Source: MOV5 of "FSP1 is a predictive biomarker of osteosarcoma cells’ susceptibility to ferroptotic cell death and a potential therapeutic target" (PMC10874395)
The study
The authors compare three human osteosarcoma cell lines, U2OS, MG63 and HOS, in culture. They test how each responds to drugs that induce ferroptosis (an iron-dependent cell death involving lipid peroxides), and also compare their expression of epithelial-mesenchymal transition markers, their migration and their invasion.

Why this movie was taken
It is one of six movies (MOV1-6) of the scratch wound assay. Cells were grown to 100% confluence in 6-well plates and the layer was scratched with a p200 pipette tip. No drug treatment is described for this assay. The file is labelled only MOV5; from the file order the line is probably HOS, but this is not stated. Single greyscale transmitted-light view with no fluorescent marker described; the black side bars are empty. The paper gives one image every 30 min over 24 h on a Leica THUNDER imager; this file has only 16 frames, so its frame interval is uncertain. No clock or scale bar is visible.

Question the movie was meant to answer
How do the cells at and around the scratch behave over time, and what happens to the cell-free area?

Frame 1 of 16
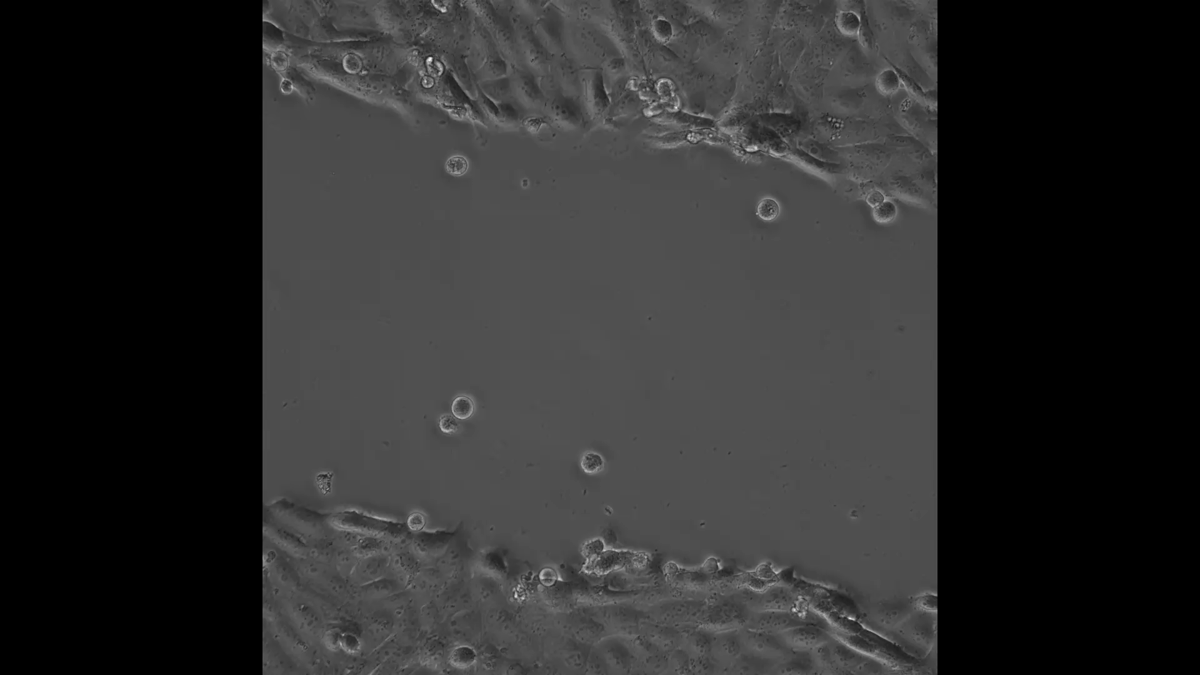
Two confluent sheets of human osteosarcoma cells, probably HOS, face each other across a strip just stripped bare by the pipette tip. These are tumour cells of bone-forming mesenchymal origin, flattened and packed as overlapping polygons and spindles. Losing neighbours on one side frees a cell from contact inhibition; in other scratched cultures, edge cells then polarise through Rac and Cdc42, push actin-rich lamellipodia into the space, grip the substrate through integrin adhesions and pull their bodies forward with myosin. The assay asks how fast this line does so without drug, and whether its cells advance as a sheet or break away singly, a trait linked to their mesenchymal character.

At present the cells look freshly wounded, not yet migratory. Both margins are ragged, with cells bunched, folded back or stretched along the cut and granular, blebbed clumps that are probably torn or dying cells. Few broad lamellipodia reach into the gap, and no spread cell occupies it. The isolated spheres there are probably cells knocked loose by the tip, alive or dead; whether they reattach will tell. Smooth round cells within the sheets may be in mitosis, so division as well as migration could help fill the gap.

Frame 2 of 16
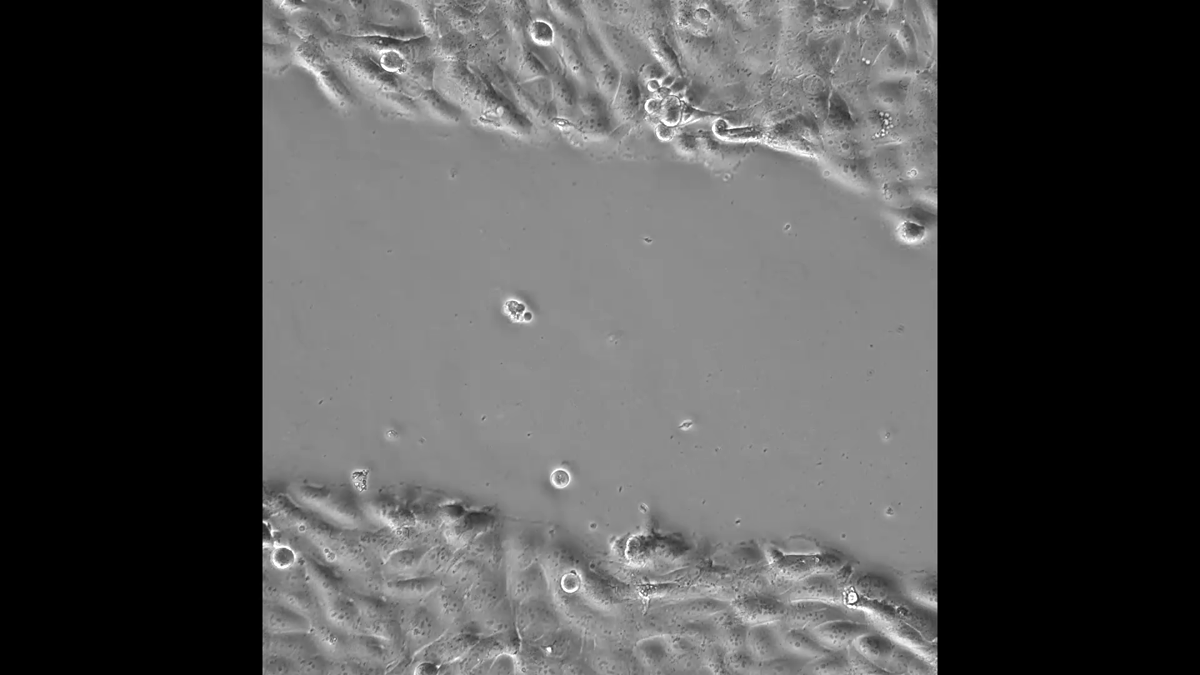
Both wound margins have begun to move: edge cells are spreading onto the bare plastic, and the gap is slightly narrower. The field has shifted sideways, but debris stuck to the dish serves as a landmark. The lower margin now almost touches a clump that was clear of it. A notch in that margin has been bridged by a thin cell layer, and blebbed bumps along the cut have given way to flat cells fronted by thin, ruffled sheets. The upper edge has also put out flat protrusions beneath its rounded cluster.

These sheets are probably lamellipodia, driven by branched actin assembly under Rac. Their appearance before any obvious translocation of cell bodies suggests that spreading accounts for much of this first advance. The cells stay in contact with their neighbours, and none has broken away.

Most of the loose spheres in the gap have gone or moved and none has spread, so they were probably detached cells that are not seeding closure.

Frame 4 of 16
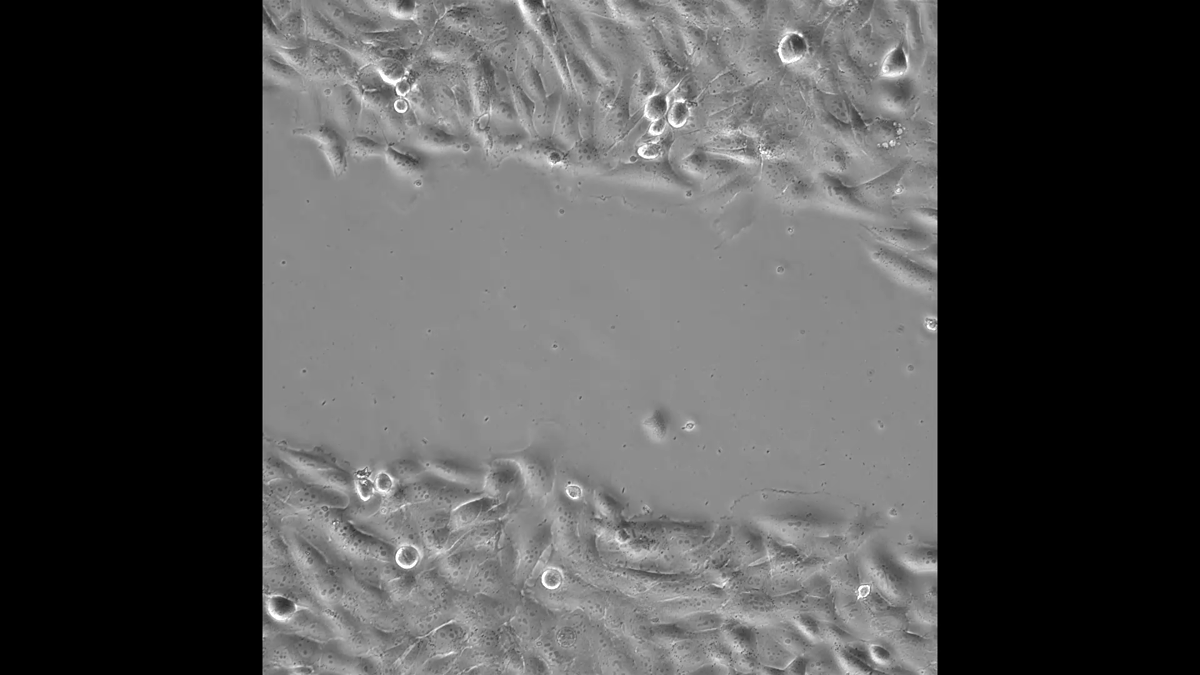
Both sheets are now moving as well as spreading: cell bodies have followed their leading edges into the wound, and the gap has narrowed by roughly a quarter. The granular clump that lay just ahead of the lower margin has stayed put while cells advanced around it. Broad, thin lamellae lead along both edges, including a wide ruffled one on the lower side. Adhesion to the substrate and myosin contraction are probably pulling the cell bodies up behind them.

The advance is mostly collective but uneven. Spindle-shaped cells project ahead of the upper margin at either end, loosely packed, as might be expected of mesenchymal-type cells; no clear single-cell invasion of the gap is visible.

Smooth, paired round cells appeared in the lower sheet at the intervening time point, probably daughters finishing division. Fewer remain rounded now, so some may have respread. Division may be adding cells, but advance this early is better explained by migration. The blurred body in the gap is probably floating.

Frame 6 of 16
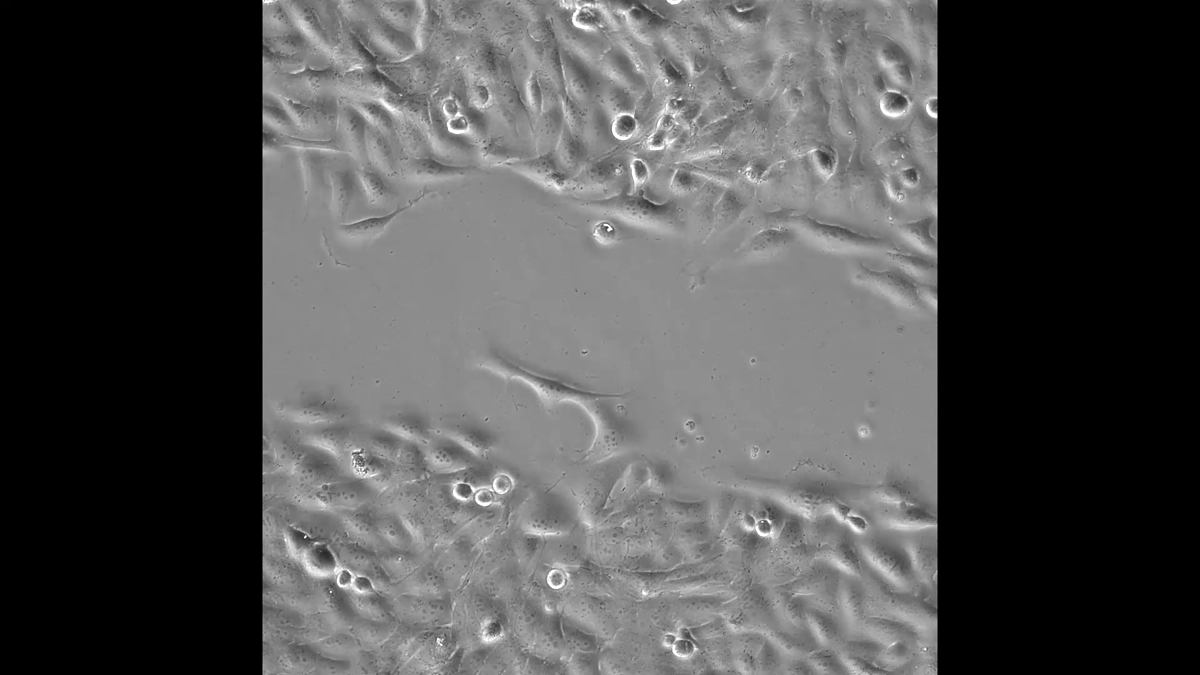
The advance is no longer purely collective: leader cells are pulling out of both sheets into the open wound. From the lower margin, a cell first pushed forward on a long tail. A spindle-shaped cell now lies across the wound well ahead of the front, apparently joined to a second cell still linked to the sheet. Their smooth concave sides, strung between pointed ends, suggest actomyosin tension between adhesion sites. A spindle at the upper front likewise trails a thin process back to its neighbours. Such loose, partly attached leaders fit a mesenchymal phenotype, though complete detachment is not clear.

The sheets follow, closing roughly a quarter of the space that remained. The granular clump that had stayed put has begun to shift toward the wound and now sits behind a row of advancing cells, so it is probably being carried by the sheet.

Small paired round cells have appeared within both sheets, probably newly divided daughters. One round cell in the lower sheet has stayed unchanged throughout, so it may be loosely attached or arrested rather than dividing normally.

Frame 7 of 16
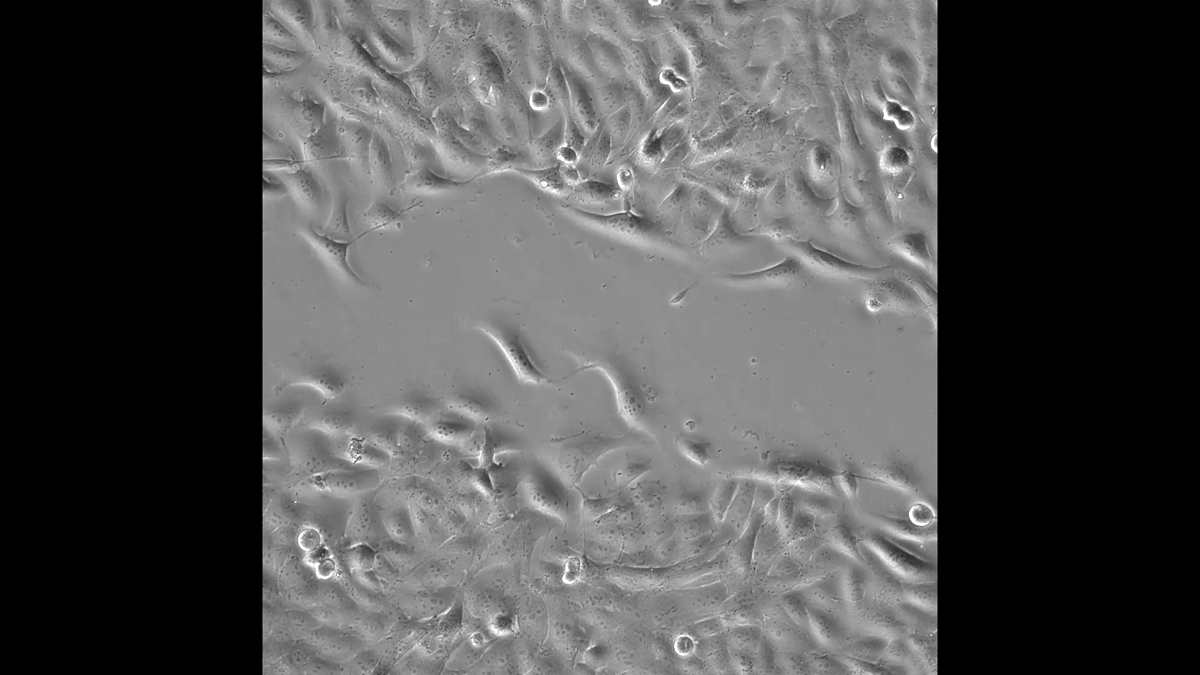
Two leader cells are now working loose from the lower sheet and largely from each other. Their broad junction in the previous frame has thinned to a fine strand as the first turns and crawls further into the wound, and the second keeps only a tapered rear near the sheet. Forward traction, with myosin pulling the rears free faster than contacts can hold, would explain this; the strand may be a stretched junction or a retraction fibre. The upper spindle has also advanced, still tethered to a neighbour.

The sheets keep pace behind them, closing about a fifth of the remaining space, as fast as in earlier intervals; closure therefore does not rest on the leaders alone. A lower-edge cell bulges forward with a concave rear, a typical polarised crawling shape. The granular clump again shifts toward the wound with its neighbours.

Division looks active: a rounded cell in the upper sheet is now dumbbell-shaped, probably in cytokinesis, and the round cluster near the lower front has given way to angular cells, probably respreading daughters. Another round group persists deeper in that sheet. The lower sheet's long-unchanged round cell now appears bilobed, which could be late division, breakdown or a second body lying against it.

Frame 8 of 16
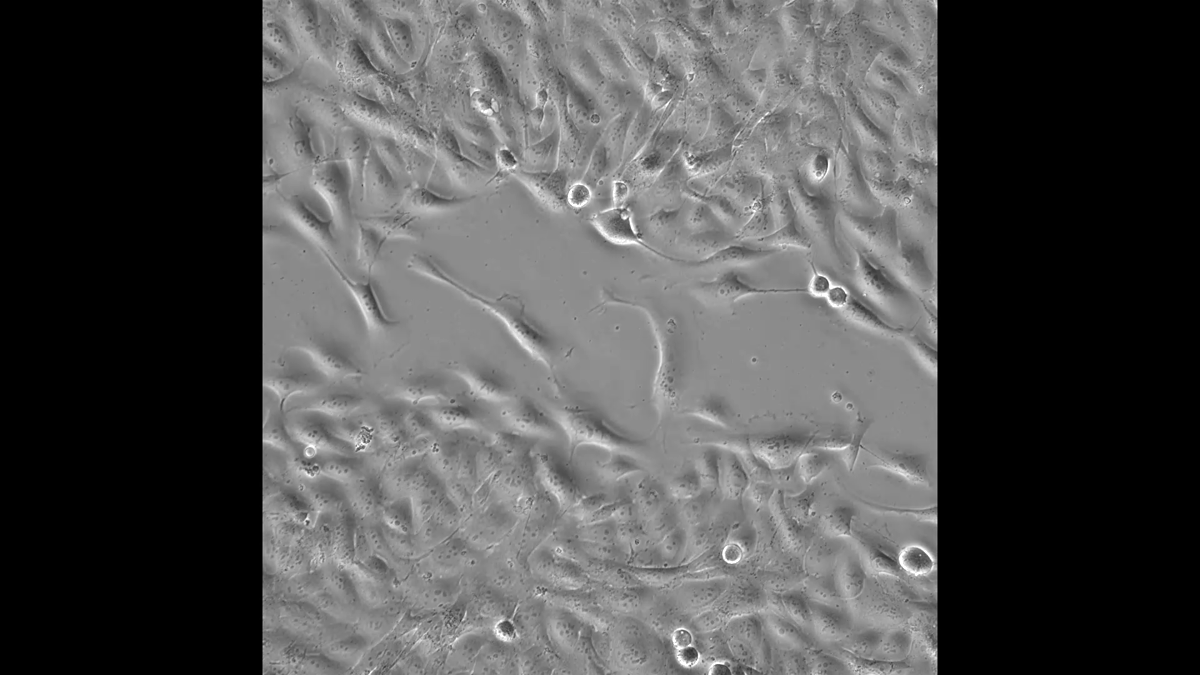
The wound is now being crossed by individual cells ahead of the two fronts. The strand joining the lower leaders is gone, so they have parted. The first is now a long spindle nearly spanning the gap, with a blunt extended front, a ruffle on its flank and a fine tail near the lower sheet. The second has stretched toward the upper sheet and flared at its tip, while its rear still tapers to the lower margin. Such elongation suggests protrusion outpacing release of rear adhesions.

From the upper sheet, the leading spindle has crawled almost to the opposing margin. The sheets advance behind, so the gap narrows further, unevenly.

Division reaches the front itself: paired round cells at the upper edge, probably new daughters, retain thin links to spindle-shaped neighbours. A round cell deep in the lower sheet, with a plate-like line across it earlier, is now a pair. The upper dumbbell is no longer visible, consistent with its daughters respreading. Mitosis thus adds cells, but the gap's narrowing still follows crawling.

The lower sheet's long-rounded cell has gone from its place, and a similar sphere now sits several cell widths along the sheet where none was before. It may be the same cell, loosely attached and displaced, or a different one.

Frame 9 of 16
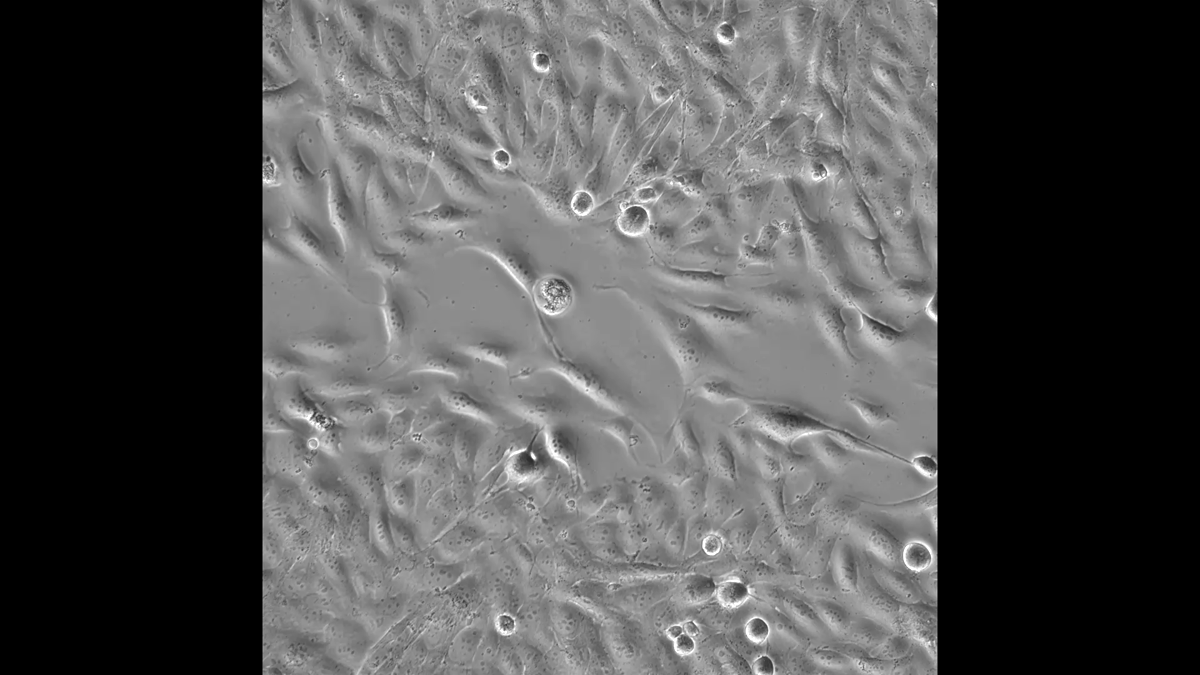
Cells reaching out from opposite sides are now close to bridging the wound, dividing the open space into pockets. The first lower leader's body has moved up toward its old front, which shortened as its tail stretched. Myosin-driven body advance with slow rear release would explain this. The tail now meets a lower-edge cell following behind, so the two form a chain, though contact does not prove a junction. The second leader has broadened mid-gap, close to cells from both sheets; the upper-left spindle almost reaches the lower margin.

Mitotic rounding is probably increasing: more round cells appear in both sheets, a polygonal upper-edge cell is now a smooth sphere, and a lower-sheet cell is drawn up on retraction fibres. Two spread cells near the earlier front pair are probably its daughters. Rounding may briefly halt individual crawling even as division adds cells.

The large granular sphere beside the leader is probably a swollen, detached, dying cell that drifted in.

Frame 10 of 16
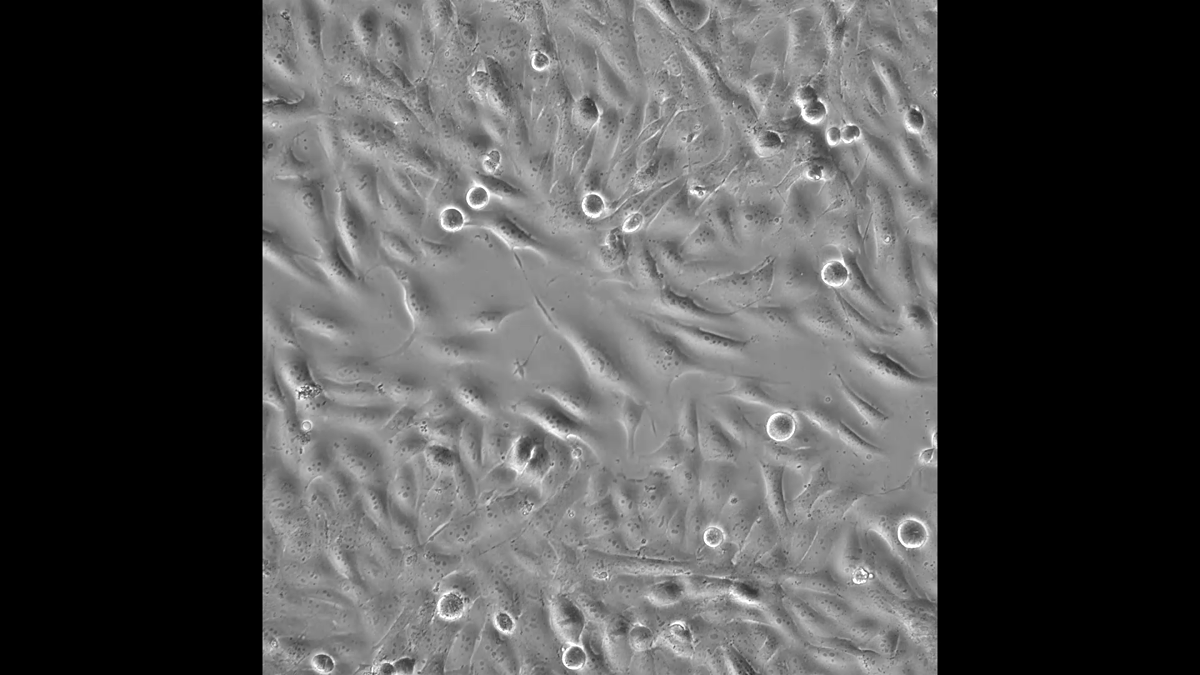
The wound is now bridged: the first lower leader has crossed to the upper sheet, its body lying against that margin while its rear thins to a fine strand running back toward the follower. That strand is probably a stretched tail or retraction fibre left where rear adhesions release slowly. The second leader has spread broadly alongside upper-sheet spindles, and its narrow rear stalk has given way to a concave edge, suggesting tension between adhesions. The upper-left spindle now contacts the lower margin, so the remaining space is split into pockets.

Division continues in parallel. The lower-sheet cell drawn up on fibres now shows a bright cleft, probably two daughters, and paired spheres appear in the upper sheet, including at its front. A drawn-up pair deeper in the lower sheet has separated and flattened. A smooth sphere now sits where an elongated cell lay at the lower front, so that cell has probably rounded for mitosis. The granular sphere is gone from the gap, supporting its being detached. The sphere that appeared in the lower sheet two frames ago still has not respread.

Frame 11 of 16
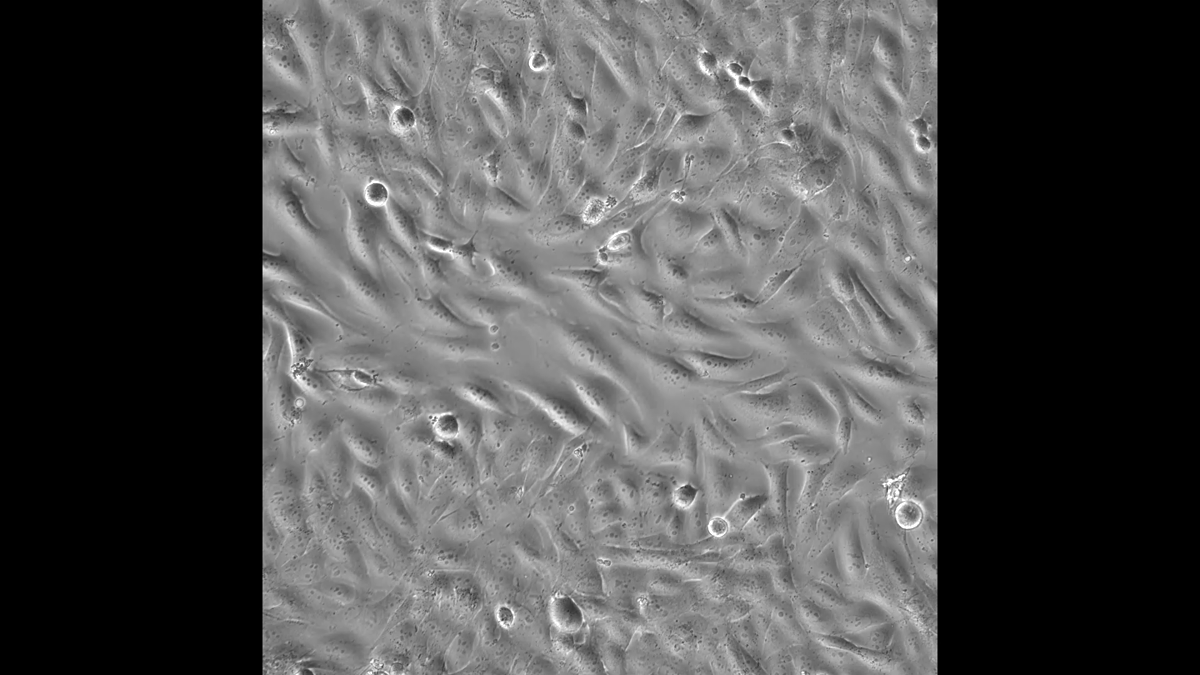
The wound is now nearly closed: cells have crowded into the pocket that was still open beside the bridging cells, leaving only small, narrow bare patches. They lie as roughly parallel spindles slanting across the former gap. Neighbours in other dense spindle-cell cultures align through contact guidance and steric packing, and that probably operates here. With little free edge left, broad lamellipodia are less obvious. The fine strand trailing from the first leader has gone, so its rear adhesions probably released or the fibre broke.

Division now seems to be feeding closure directly. The large sphere at the lower front has been replaced by flat cells, and an upper-sheet sphere by two slender cells side by side, probably respread daughters. The paired spheres at the upper front have also gone, and fewer round cells remain overall, though new ones appear, so this round of mitosis may be easing. One upper-sheet sphere is now granular and blebbed, possibly dying. The lower sheet's isolated round cell still has not respread.

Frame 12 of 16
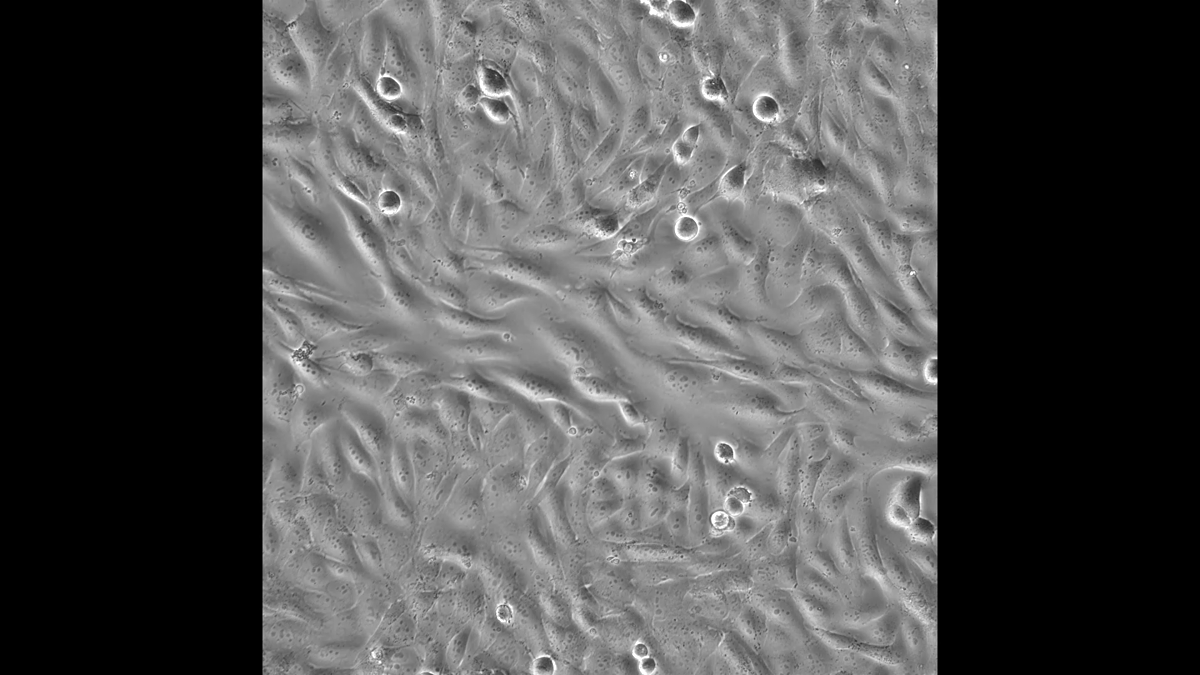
With little free edge left, the cells are now packing and aligning more than invading, and closure has slowed. Only narrow bare pockets remain, changed little except where a spindle from the upper side has eased its blunt tip further into the central one. Its neighbours form nearly parallel rows, now lying more along the former wound than across it. Renewed contacts probably restrict protrusion, while steric crowding and contact guidance steer cells alongside one another.

Mitosis does not seem to be easing, as I suggested last time: more smooth round cells stand in the upper sheet, including an adjacent pair and a bilobed cell that are probably dividing. The sphere just behind the lower front has gone, leaving flat cells, probably respread daughters.

The blebbed upper-sheet sphere is no longer recognisable, though a partly spread granular cell lies nearby, so death remains unproven. Its vesiculated neighbour has collapsed into a cluster of vesicles, more consistent with dying. The lower sheet's isolated round cell remains unspread and now has a rougher outline.

